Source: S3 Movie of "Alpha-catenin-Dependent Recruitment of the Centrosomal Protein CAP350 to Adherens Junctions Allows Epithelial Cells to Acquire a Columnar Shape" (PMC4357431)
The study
The authors use cultured MDCKII cells (dog kidney epithelium) to ask whether CAP350, a microtubule-binding protein known from the centrosome, has a role in cell-cell contacts, microtubule organisation and epithelial cell shape. They compare cells in which CAP350 is knocked down by lentiviral shRNA with control cells.

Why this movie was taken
It is the control of a calcium-switch experiment. The cells were infected with shm4, a control lentivirus whose shRNA against CAP350 carries four point mutations, and transfected with GFP-α-catenin (green), which reports the adherens junction protein α-catenin; only transfected cells are visible. Cells were kept for 2 h in 4 mM EGTA, which chelates calcium to disrupt cell-cell contacts, then washed into complete medium and recorded at 37°C with a 63x objective for 12 h. Single panel, 48 frames; the methods give 8 or 15 min intervals, and 15 min fits this file. No clock or scale bar is visible in the frames seen.

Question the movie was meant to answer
After calcium is returned, where is α-catenin over time, and how do the cells and any contacts between them behave?

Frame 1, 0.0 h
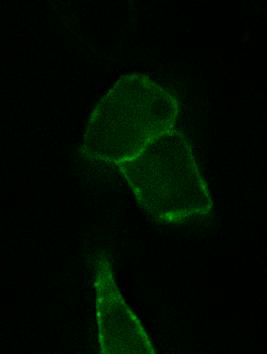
MDCKII cells join through adherens junctions. E-cadherin on neighbouring cells binds across the gap only when calcium holds its extracellular domain rigid, and inside each cell β-catenin links the cadherin tail to α-catenin, which couples it to actin. EGTA breaks this adhesion. When calcium returns to MDCK cells, E-cadherin rises at contacts within 5–10 min and is clear there by 30 min [PMC3055898]. These control cells should keep their CAP350, so the movie sets the normal course of that rebuilding.

At the start, α-catenin is already at the cell cortex, above a weaker cytoplasmic pool. Two transfected cells share a curved border carrying about twice the signal of their free outline. That suggests a young or surviving contact, but two labelled membranes lying together would give the same doubling. Either EGTA did not fully separate this pair, or they re-adhered before recording began; the frame cannot say which. The lower cell of the pair also concentrates α-catenin in patches on its far edge and flank, possibly where it touches unlabelled neighbours. Beyond the upper cell's far side, two very faint converging lines probably outline a weakly labelled cell close to it. Another, tapered cell carries small puncta along its sides and has no visible contact with the pair, so α-catenin at the membrane does not by itself prove a junction.

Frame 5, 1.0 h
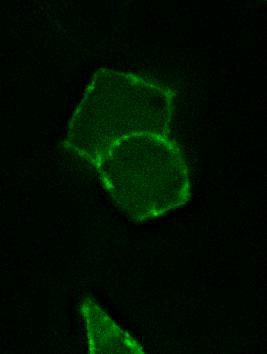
The pair keeps its junction through the first hour and lengthens it by about a fifth, while the forces on its two sides appear unequal. The shared border grows from a shallow S into a longer arch as the lower cell rounds and bulges into its partner. The lower cell may have the higher internal pressure, but the upper cell could instead be drawing the border toward itself: in MDCK monolayers, a contact drifts toward the partner made more contractile by active RhoA [PMC4457789]. Active crawling beneath the neighbour could look similar. α-Catenin along the border shifts between patchy and more even from frame to frame, with dimmer stretches remaining, so cadherin-catenin clusters are probably still being rearranged rather than settled into a mature belt.

The upper cell changes from rounded to polygonal, its edges straightening between sharp corners, some with brighter α-catenin. The faint neighbour beside its far side, or unlabelled ones, may be pulling there through new junctions, but attachment to the substrate could also hold those corners. The tapered cell withdraws its tip away from the pair, so these labelled cells are not converging.

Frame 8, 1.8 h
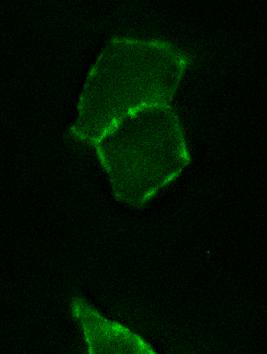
The pair's junction lengthens again, to over a third above its starting length, and its arch becomes shallower for that length without disappearing. The lower cell bulges relatively less into its partner, most of this easing occurring early in the interval, and becomes polygonal like the upper cell. Forces across the contact are probably becoming somewhat better matched; reduced crawling beneath the partner would also fit. α-Catenin gathers into thick clusters along one half of the border, with thinner stretches between, so the junction is reorganising rather than forming an even belt.

The lower cell's far edge becomes a straight line carrying elongated α-catenin segments, while the corner beside it stays weak. This selective enrichment favours adhesion to unlabelled neighbours, though they cannot be seen.

The pair also shifts away from the tapered cell, whose tip moves little, and the upper cell's outer side advances furthest, toward the faintly labelled neighbour beyond it. Their contact survives this movement, so it is mechanically coherent.

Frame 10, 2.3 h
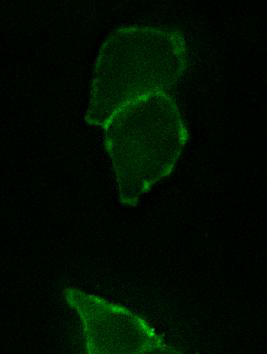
The pair shortens its junction by about a fifth and spreads its α-catenin more evenly. The thick clusters of the previous frame first merge into a nearly continuous band, the straightest the border has been so far, then the band thins and arches somewhat into the upper cell again. Cadherin-catenin clusters may be fusing, but they may also be replaced: in confluent MDCK cells, E-cadherin at junctions turns over in about 4 min [PMC4457789], far faster than these frames follow. A small focus change could also thin the band. The straightness is thus a passing state, and no lasting balance of forces has been reached.

The upper cell keeps advancing on its outer side, and one outer corner widens into a broad, patchy α-catenin zone, perhaps a ruffle or overlapping membrane. The lower cell's body follows, but its narrow far end stays in place, so the cell stretches into a taper, probably held there by substrate adhesion. Along its far edge, the elongated segments shorten into separate foci; these could be remodelling contacts with unlabelled neighbours.

The tapered cell extends its tip slightly toward the pair and puts out a small side protrusion, without touching them.

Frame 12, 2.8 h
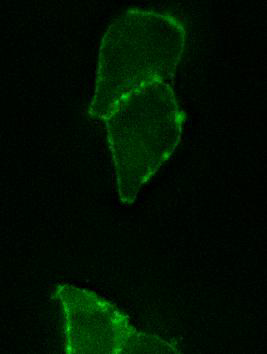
The pair's junction reverts from a band to separate α-catenin clusters, so the earlier evenness was transient rather than progress toward a belt. Clusters appear first along the arch, then form a beaded row as the contact straightens and runs obliquely. Cadherin-catenin complexes are probably concentrating where actin pulls on the contact; in endothelial cells and scatter-factor-treated MDCK cells, punctate cadherin junctions attached to radial actin bear tension [PMC4661603], though actin is not seen here. The cells are being stretched: the upper cell still advances, while the lower cell's narrow end stays put and its body lengthens. The upper cell's patchy corner flares, then smooths into cortex, favouring a ruffle.

The tapered cell meets a fourth labelled cell, whose domed edge becomes clearer over the interval. What I called a side protrusion was probably this neighbour's edge, though a lamella of the same cell remains possible. α-Catenin gathers into clumps near their meeting point as the tapered cell's edge loses its continuous band, which suggests a young or remodelling contact.

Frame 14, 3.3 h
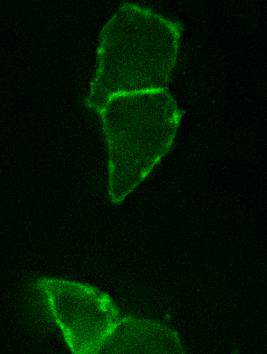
The pair's junction consolidates from separate clusters into one continuous, straight line of α-catenin. The beads first merge into a thick, uneven band, which then thins and brightens while the contact swings across the pair and its strongly labelled part shortens. Actomyosin is probably pulling the contact taut, but packing into less length explains little of the brightening: the whole border shortens by only about a twentieth, and the free edges brighten too, so it stays about twice as strong as they are. Recruitment from the cytoplasm, or a membrane turning more upright in the focal plane, could add signal and sharpness. One end still bends into a dimmer stretch, and an earlier even band was transient, so this need not be a finished belt. Both cells become more angular, and the lower cell's blunt far end narrows to a point.

The fourth cell is now clearly separate, dimmer inside than the tapered cell and divided from it by a distinct α-catenin border, consistent with a strengthening junction. The large clumps sit on the tapered cell's upper edge beside this border, so my earlier assignment of them to the contact was too simple; they may be ruffles or folded membrane.

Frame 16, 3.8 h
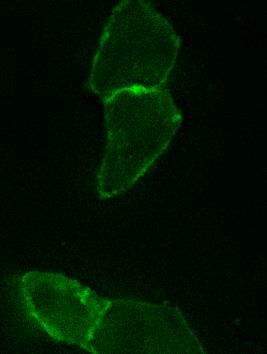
The pair's junction loses its even line while continuing to shorten, so the consolidation at 3.3 h was another passing state. The contact first bends and becomes uneven, then gathers α-catenin into one thick central cluster with thinner arms. Contraction may be crowding cadherin-catenin complexes into the middle as the border gets shorter. Local slackening would also fit: in micropatterned cell pairs, blocking contraction makes contacts more curved and their cadherin clusters brighter [PMC9385638]. Membrane folding or tilting in focus could also thicken the middle. Both cells stay joined as the upper one moves further outward. Along the lower cell's oblique flank, separate foci give way to a smoother, thinner line, while one compact focus persists at the corner. Its far tip shifts sideways and blunts, so any anchorage there is not fixed.

The tapered cell rounds its pointed end, and its border with the fourth cell becomes straighter, ending at an α-catenin-rich corner. The fourth cell's domed edge flattens toward that corner, as expected if their junction now bears tension. The clumps lie inside a fainter margin, favouring ruffles or folded membrane over junction.

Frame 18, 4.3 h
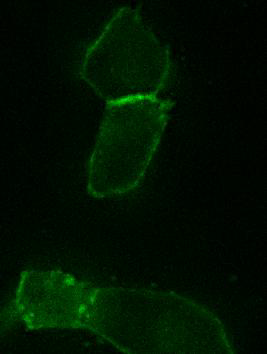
The pair's junction recovers its taut, even state while the second labelled contact breaks up. The central cluster between the pair spreads along the border as it flattens, leaving a bar about a fifth shorter than at 3.8 h, which then arches slightly. Renewed actomyosin tension has probably drawn the membrane straight and packed cadherin-catenin complexes together. The cells' free edges angle inward to its ends and are about three times dimmer. Two overlapping membranes would give only a twofold difference, so α-catenin is now genuinely enriched at the contact. The upper cell now retreats toward its partner, ending its outward advance. The lower cell's far end widens as the taper relaxes, and its corner focus spreads into an irregular protrusion near the junction, more like a ruffle than a stable adhesion.

The tapered cell shortens into a compact box as the fourth cell extends away. Their border first straightens, then fragments into foci, so the strengthening I inferred did not last. Pulling may be disrupting it, though cell thickening or tilted membrane could also explain the foci and the brighter interior.

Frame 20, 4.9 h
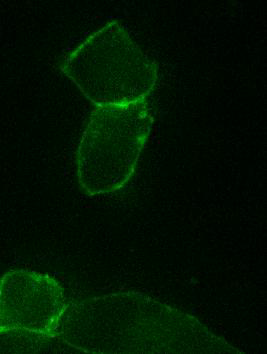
The contact between the boxy, formerly tapered cell and the fourth cell rebuilds, so its fragmentation at 4.3 h was temporary rearrangement rather than loss of adhesion. Scattered α-catenin foci first gather into one compact cluster, then spread into a short oblique bar as the fourth cell's end stays with its leftward-shifting partner. Cadherin-catenin clusters are probably fusing, then being drawn out along the membrane; a membrane turning upright could also sharpen the line. The boxy cell rounds, and its upper clumps flatten into the cortex, supporting ruffles. Its lower border strengthens beside a weakly fluorescent area, perhaps another labelled cell.

The pair stays joined, but its contact loses its even bar: α-catenin thins at one end, and the arch flips to sag slightly into the lower cell. The balance of tension has probably shifted, as the upper cell retracts into a kite shape with a straight, enriched outer edge. The lower cell rounds, and its ruffle contracts to foci along its flank.

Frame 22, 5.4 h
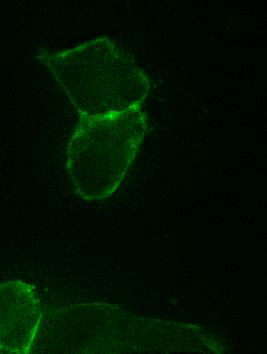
The boxy cell and the fourth cell draw their contact into a taut junction. α-Catenin, which formed a thick, partly doubled bar, first tapers into a wedge and then becomes a thin, straight, longer line, as expected if tension aligns the membranes; a more upright membrane could look similar. The fourth cell's dome lowers, and a diffuse α-catenin patch appears at its far corner, probably a ruffle.

The pair stays joined, but its contact moves away from evenness. α-Catenin breaks into several clusters, then concentrates in a central cluster and another at one end, while the opposite end broadens into a dimmer triangular zone, perhaps membrane folding or partly separating. The lower cell's flank foci disperse as its opposite shoulder gains α-catenin, so its cortical activity has probably shifted sides. The upper cell extends one outer corner as a small protrusion.

All labelled cells shift together, so some of the boxy cell's leftward movement at 4.9 h may have been stage drift.

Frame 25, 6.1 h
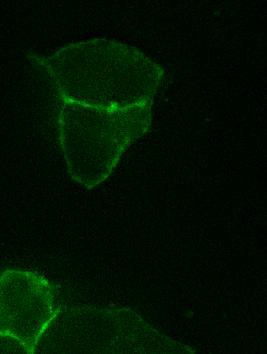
The pair lengthens its junction and extends it to nearly the full width of both cells. The dim triangular zone at one end first gathers α-catenin into a compact corner, then resolves into a thin line as the lower cell's shoulder moves outward. This closing-up argues against my suggestion of partial separation: the membrane was probably folded or loosely apposed and has since zipped together, perhaps helped by lateral spreading of both cells. α-Catenin stays concentrated at both ends and in one cluster within the contact, so the cadherin-catenin complexes are still not an even belt. The upper cell flattens into a dome, while the lower becomes a wedge; their shared border sags gently into the lower cell.

The boxy cell's lower border arches into it and joins its junction with the fourth cell at an α-catenin-rich vertex, strengthening the case for a third labelled partner there. The fourth cell abruptly withdraws its long far arm late in the interval, yet stays joined as this contact begins to curve.

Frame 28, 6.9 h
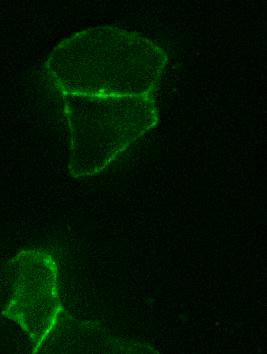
The pair pulls its shared border straight across both cells, probably as actomyosin tension rises along it and the pressures on either side even out. The sag disappears mostly early, and α-catenin spreads from the end clusters into a more continuous line, although one end stays thinner. The central cluster persists but shrinks and shifts along the contact. Cadherin-catenin complexes may slide within the junction, but cluster loss on one side and growth on the other by turnover would look the same at this frame rate; so could a small membrane fold. The upper cell withdraws its corner protrusion, while the lower cell's concave flank straightens and its far tip shifts sideways.

The boxy cell narrows and lengthens as its junction with the fourth cell becomes a taut line that continues beyond the boxy cell's lower corner. That continuation probably separates the fourth cell from the third labelled partner, supporting a three-cell vertex. The fourth cell keeps retracting and its free edge fades, yet its α-catenin-rich contact holds. The upward shift of the other cells may be partly stage drift, but the fourth cell's edge falls against it.

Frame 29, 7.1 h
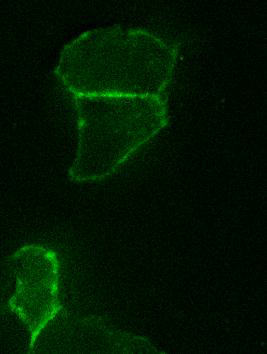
The pair keeps its junction taut and packs its α-catenin more evenly. The central cluster flattens into the line while the contact stays straight and about the same length, so cadherin-catenin complexes probably spread along the membrane; a small fold pulling flat would look similar. One end remains thinner, so the belt is still incomplete.

The two cells shift sideways together, but the lower cell's far tip barely moves, so its flank bends inward and its body is sheared. The boxy cell does not share the shift, which argues for migration rather than stage drift, with the tip probably held by substrate or an unlabelled neighbour. An α-catenin focus on that flank now lies farther from the junction, having either slid there or formed anew.

The boxy cell pulls in its side corner and narrows toward the vertex. Its contact with the fourth cell curves, suggesting lower tension, while the fourth cell's faint edge bulges outward slightly, so its retraction has paused.

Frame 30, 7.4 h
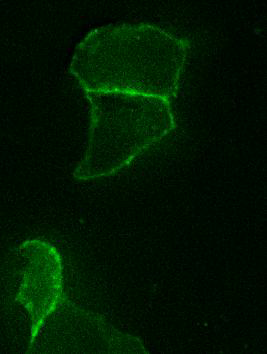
The pair fills in the weak end of its junction, which becomes more even as a whole while losing its perfectly straight line. α-Catenin now runs brightly to that end and around the corner into the lower cell's shoulder, where a fuzzy, looped margin has become a single thin line. Folded membrane there was probably pulled flat, bringing cadherin-catenin complexes into line. The contact tilts and bends slightly, and its other half looks broader, but the brightness along the full border now varies less than at 7.1 h. Length is hardly changed, so the extra signal at the weak end reflects redistribution or recruitment rather than shortening. The upper cell's edge ends just outside this corner, perhaps overhanging its partner.

The upper cell moves farthest sideways and the lower cell's tip least, so the pair keeps shearing. The lower cell's flank focus spreads into a smear, which favours a labile cluster over a fixed adhesion, while another brightens on its oblique edge.

The boxy cell hollows its outer side and narrows. The fourth cell loses its bulge: its edge now runs nearly straight from their intact contact, probably under tension, as its far side resumes retracting.

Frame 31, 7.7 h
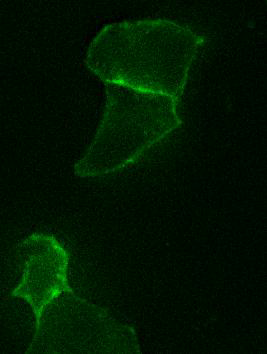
The pair keeps shearing and its junction shortens and tilts, undoing the evenness of 7.4 h. α-Catenin gathers into two thick segments, one near the trailing end and one mid-contact, while the recently filled leading end thins again. Cadherin-catenin complexes are probably being packed as the contact contracts, though membrane tilting in focus could also thicken parts of it. The upper cell's side edge now nearly meets that thin corner, so any overhang has narrowed.

The upper cell moves on while the lower cell's tip hardly shifts, stretching the lower cell into an oblique wedge. The focus on its oblique edge also stays almost in place, which suggests anchorage to substrate or an unlabelled neighbour; the opposite flank smear fades.

The boxy cell shortens and draws out its side corner as its lower tail is replaced by a longer line between the fourth cell and the presumed third partner. The three-cell vertex has thus moved toward the boxy cell, whose shorter contact with the fourth cell thickens into a cluster at its outer end.

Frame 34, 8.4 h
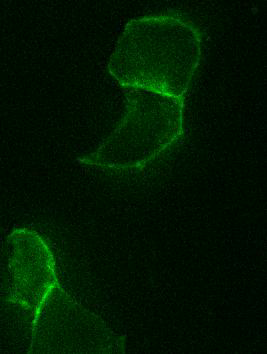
The pair's migration is now limited by its trailing side: the upper cell draws in its rear while its front barely advances, so it becomes compact and its leading corner rounds off. The lower cell thins into a curved, sharply pointed tail that lifts slightly, a sign that its anchorage is yielding. Its edge focus also shifts a little and becomes a corner, so it is less fixed than I suggested.

The shared junction shortens. α-Catenin first forms an even, oblique line, then breaks into clusters and rejoins as a line with one mid-contact cluster. Haze and short spikes reach into the upper cell, probably from folded or tilted membrane as the contact contracts. Both cells now meet at one sharp leading corner, closing the remaining overhang.

The boxy cell moves the opposite way, ruling out simple drift, and fills its hollow outer side, probably by spreading. Its contact with the fourth cell changes from a thick cluster through a wedge to a thin, straight line, probably under renewed tension. The fourth cell retracts slightly further.

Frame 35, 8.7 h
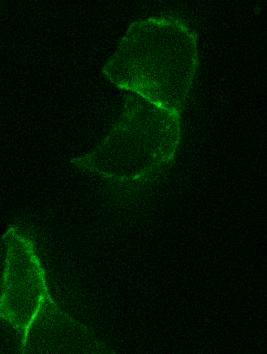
The pair's junction swings toward the lower cell at its leading end while the trailing end barely moves. The upper cell's flank lengthens on that side as its partner gives way and bulges outward, so pressure or tension across the contact has probably shifted. The junction keeps about the same length, pausing its shortening, and loses its spikes. α-Catenin forms a thin line with one compact cluster nearer the leading end, as if the membrane was pulled taut. The lower cell's angular edge rounds and becomes patchy, with a second faint line inside, probably a ruffle, though focus may contribute. Its edge focus moves outward with the margin, further evidence against a fixed anchor.

The boxy cell narrows to a pointed wedge, reversing its spreading. Its lower vertex slides along the fourth cell, lengthening their thin contact and undoing part of the 7.7 h shift. The fourth cell's free edge retreats further, but the contact holds. Much of the leftward shift is shared by all cells, so it may be drift.

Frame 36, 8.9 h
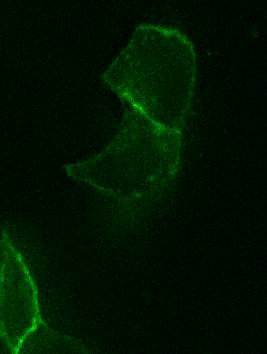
The pair starts to spread, its footprint growing by roughly a tenth in 15 min, mostly at the lower cell's far margin. The junction keeps swinging into the lower cell at its leading end and now bends there, so the forces across it have not settled. α-Catenin loses its compact cluster and spreads into a thicker band along the trailing and middle parts, leaving a thinner leading stretch. Cadherin-catenin complexes have probably redistributed along the contact, though membrane tilt could broaden the band. The lower cell's bulging flank straightens as its lower margin dims and becomes hazy, with foci left inside it; a thin lamella spreading beyond the focal plane, or a lifting ruffle, would explain this. Its tail lengthens slightly and its tip blunts.

The boxy cell is partly out of view, but its free side facing the pair smooths into an arc as the clumps there thin into a continuous line, further support for ruffles or folded cortex rather than junction. Its contact with the fourth cell stays α-catenin-rich but curves, suggesting lower tension. Both cells move down together, farther than the pair; drift may account for the shared part, but not the difference.

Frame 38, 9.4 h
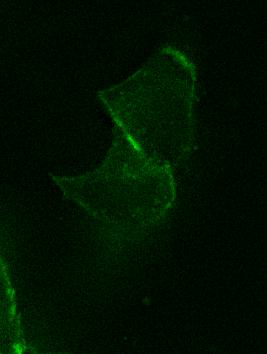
The pair spreads strongly while the leading end of its junction frays. Its footprint grows by nearly a fifth more, much of it as a hazy skirt beyond the lower cell's margin, and its free edges dim, as expected if the cells flatten and thin. α-Catenin first runs along a straight line at the contact that frays into haze at the leading end, then retreats into one short, dense bar. Beyond it no distinct line remains, and the upper cell's dim flank now ends outside the lower cell's corner. The overhang that had closed at 8.4 h has therefore reopened. Spreading may be pulling the membranes into an overlapping or peeling arrangement; tilt out of focus could look similar.

The upper cell narrows its far end early: one corner is drawn in, the side becomes slightly concave, and α-catenin condenses into a thick crescent, probably contracted or folded cortex, though an unlabelled neighbour could contribute. The lower cell rounds its flank.

The boxy cell's smooth edge facing the pair breaks into foci, so its cortex is still labile, while its vertex with the fourth cell stays enriched. Both are leaving view, partly through shared drift.

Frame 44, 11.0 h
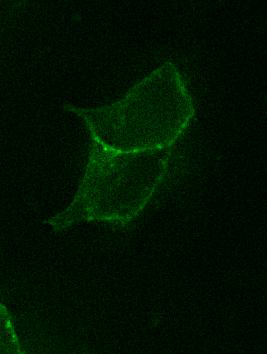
The pair stops spreading, contracts and rebuilds the leading end of its junction, so the disruption at 9.4 h was remodelling rather than the start of separation. A weak line already runs from the dense α-catenin bar to the lower cell's corner by 9.7 h, when the footprint peaks about 40% above 8.4 h, and it is strong by 10.2 h, when the overhang closes. As the hazy skirt withdraws, the contact bows quickly into the lower cell as a smooth, continuous cup by 10.5–10.7 h, then becomes beaded and slightly shallower. A bow in this direction, seen more gently near 6 h, has thus returned. The upper cell may have gained pressure, or the contracting lower cell may be pulling the border toward itself; changing membrane tilt could sharpen the line too. The late beads show that even continuous α-catenin is still not a settled belt.

The lower cell replaces its bulging flank and hazy margin with straighter, α-catenin-lined edges, consistent with a lamella withdrawing, while its tail becomes a narrow, frayed extension. The upper cell's thick crescent thins as that end becomes pointed, favouring labile cortex, and its trailing corner extends a thin spike late.

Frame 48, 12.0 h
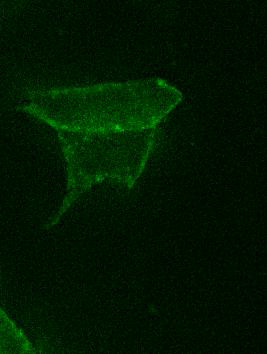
The pair keeps its junction to the end and stretches it by about a quarter, to the greatest length of the recording, roughly 1.6 times that at the start. The bow into the lower cell persists to 11.5 h and only then flattens into a nearly straight line, so the forces across the contact probably become better matched late. α-Catenin beads first merge into a thick, even band by about 11.5 h, then separate into a thinner, hazier line with clusters. The contact ends only about twice as strong as the free edges, no more than two overlapping membranes would give. The same α-catenin is perhaps spread over a longer border; membrane tilt may contribute. Twelve hours of calcium have enlarged this contact without visibly giving it a stable, even belt.

The upper cell lengthens along the contact and grows thinner across it as its spike broadens into an extension; the corner I called trailing is now advancing. The lower cell shortens toward its partner, and its far margin hollows between two corners. The tail tip hardly moves as the body withdraws, which favours renewed anchorage there, with actomyosin probably pulling the unattached edge inward. The junction withstands this pull.

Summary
MDCKII cells adhere when calcium stiffens E-cadherin on facing membranes. β- and α-catenin link the cadherin to actin, so adhesion and contractility together shape each contact. At 0 h, soon after calcium return, two labelled cells already shared a border with about twice the α-catenin signal of their free edges, and they kept it for 12 h. Its length cycled: about 1.35 times the start at 1.5 h, 0.8 at 4.3–4.6 h, 1.4 at 6–7 h, back to the starting length at 8.4 and 10.2 h, and 1.6 times at 11.5–12 h. α-Catenin alternated between clusters and even lines, most even at 3.3, 4.3, 7.1–7.4 and 11.5 h. From 8.7 to 9.7 h the pair spread by about 40% and its free edges dimmed; the contact's leading end lost its line at 9.4 h, regained a weak one at 9.7 h and a strong one by 10.2 h, as the cells contracted. A tapered cell met a fourth labelled cell by 2.8 h; their border fragmented at 4.3 h, rebuilt by 4.9 h and was taut at 5.4 h. These control cells therefore maintained and finally enlarged a contact by continual remodelling, probably driven by actomyosin, without visibly settling into a stable belt.

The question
The movie answers partly. α-Catenin is at the cortex throughout, above a weaker cytoplasmic pool. The pair's contact carries about twice the free-edge signal until 3.6 h and again at 11.7–12 h, no more than two overlapping membranes would give. It carries about 2.5–3 times from 4.1 to 9.4 h, so α-catenin is enriched there. The higher ratio at 9.7–10.5 h comes largely from dimmer free edges during spreading. Cells stay joined while migrating and reshaping, and disrupted contacts recover (4.3–4.9 h; 9.4–9.7 h). In the paper's other control recording, contacts likewise form lines within an hour, then bend and become patchy over about 4 h without parting. The present movie does not show initial recovery from EGTA, because the pair is joined at 0 h. Few cells are labelled, most neighbours are invisible (one faint outline lies near the pair at 0–1.5 h), and no knockdown is shown here, so it cannot establish CAP350's role.

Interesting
1. The pair's α-catenin shifts between clusters and an even line on straight and bowed contacts alike. Pulsed tension may redistribute cadherin-catenin complexes, or rapid turnover (about 4 min for E-cadherin in confluent MDCK cells [PMC4457789]) may rebuild them between frames. Confidence is moderate for the cycling and low for the cause. Faster z-stacks with a myosin reporter, FRAP and blebbistatin would test it.

2. The contact bows into the upper cell until 3.8 h, into the lower cell at 4.9–6.4 h, is nearly straight at 6.9–8.7 h, and bows into the lower cell again from 8.9 to 11.7 h. The balance of forces therefore changes direction between the same two cells. Confidence is high for the reversals but low for which cell is stronger: higher pressure would push the border away, whereas local contraction pulls it toward the contracting cell [PMC4457789]. Traction-force imaging and local RhoA activation in one cell would help.

3. The leading end of the contact frays as the pair spreads and recovers as it contracts (8.7–10.7 h). Spreading may draw membrane and actomyosin away from the junction. Confidence is high for the coincidence, low for cause, because it happens once and part of the lower cell is out of focus. Z-stacks with actin and all-cell membrane labels, and Rac or myosin inhibition, would test this.

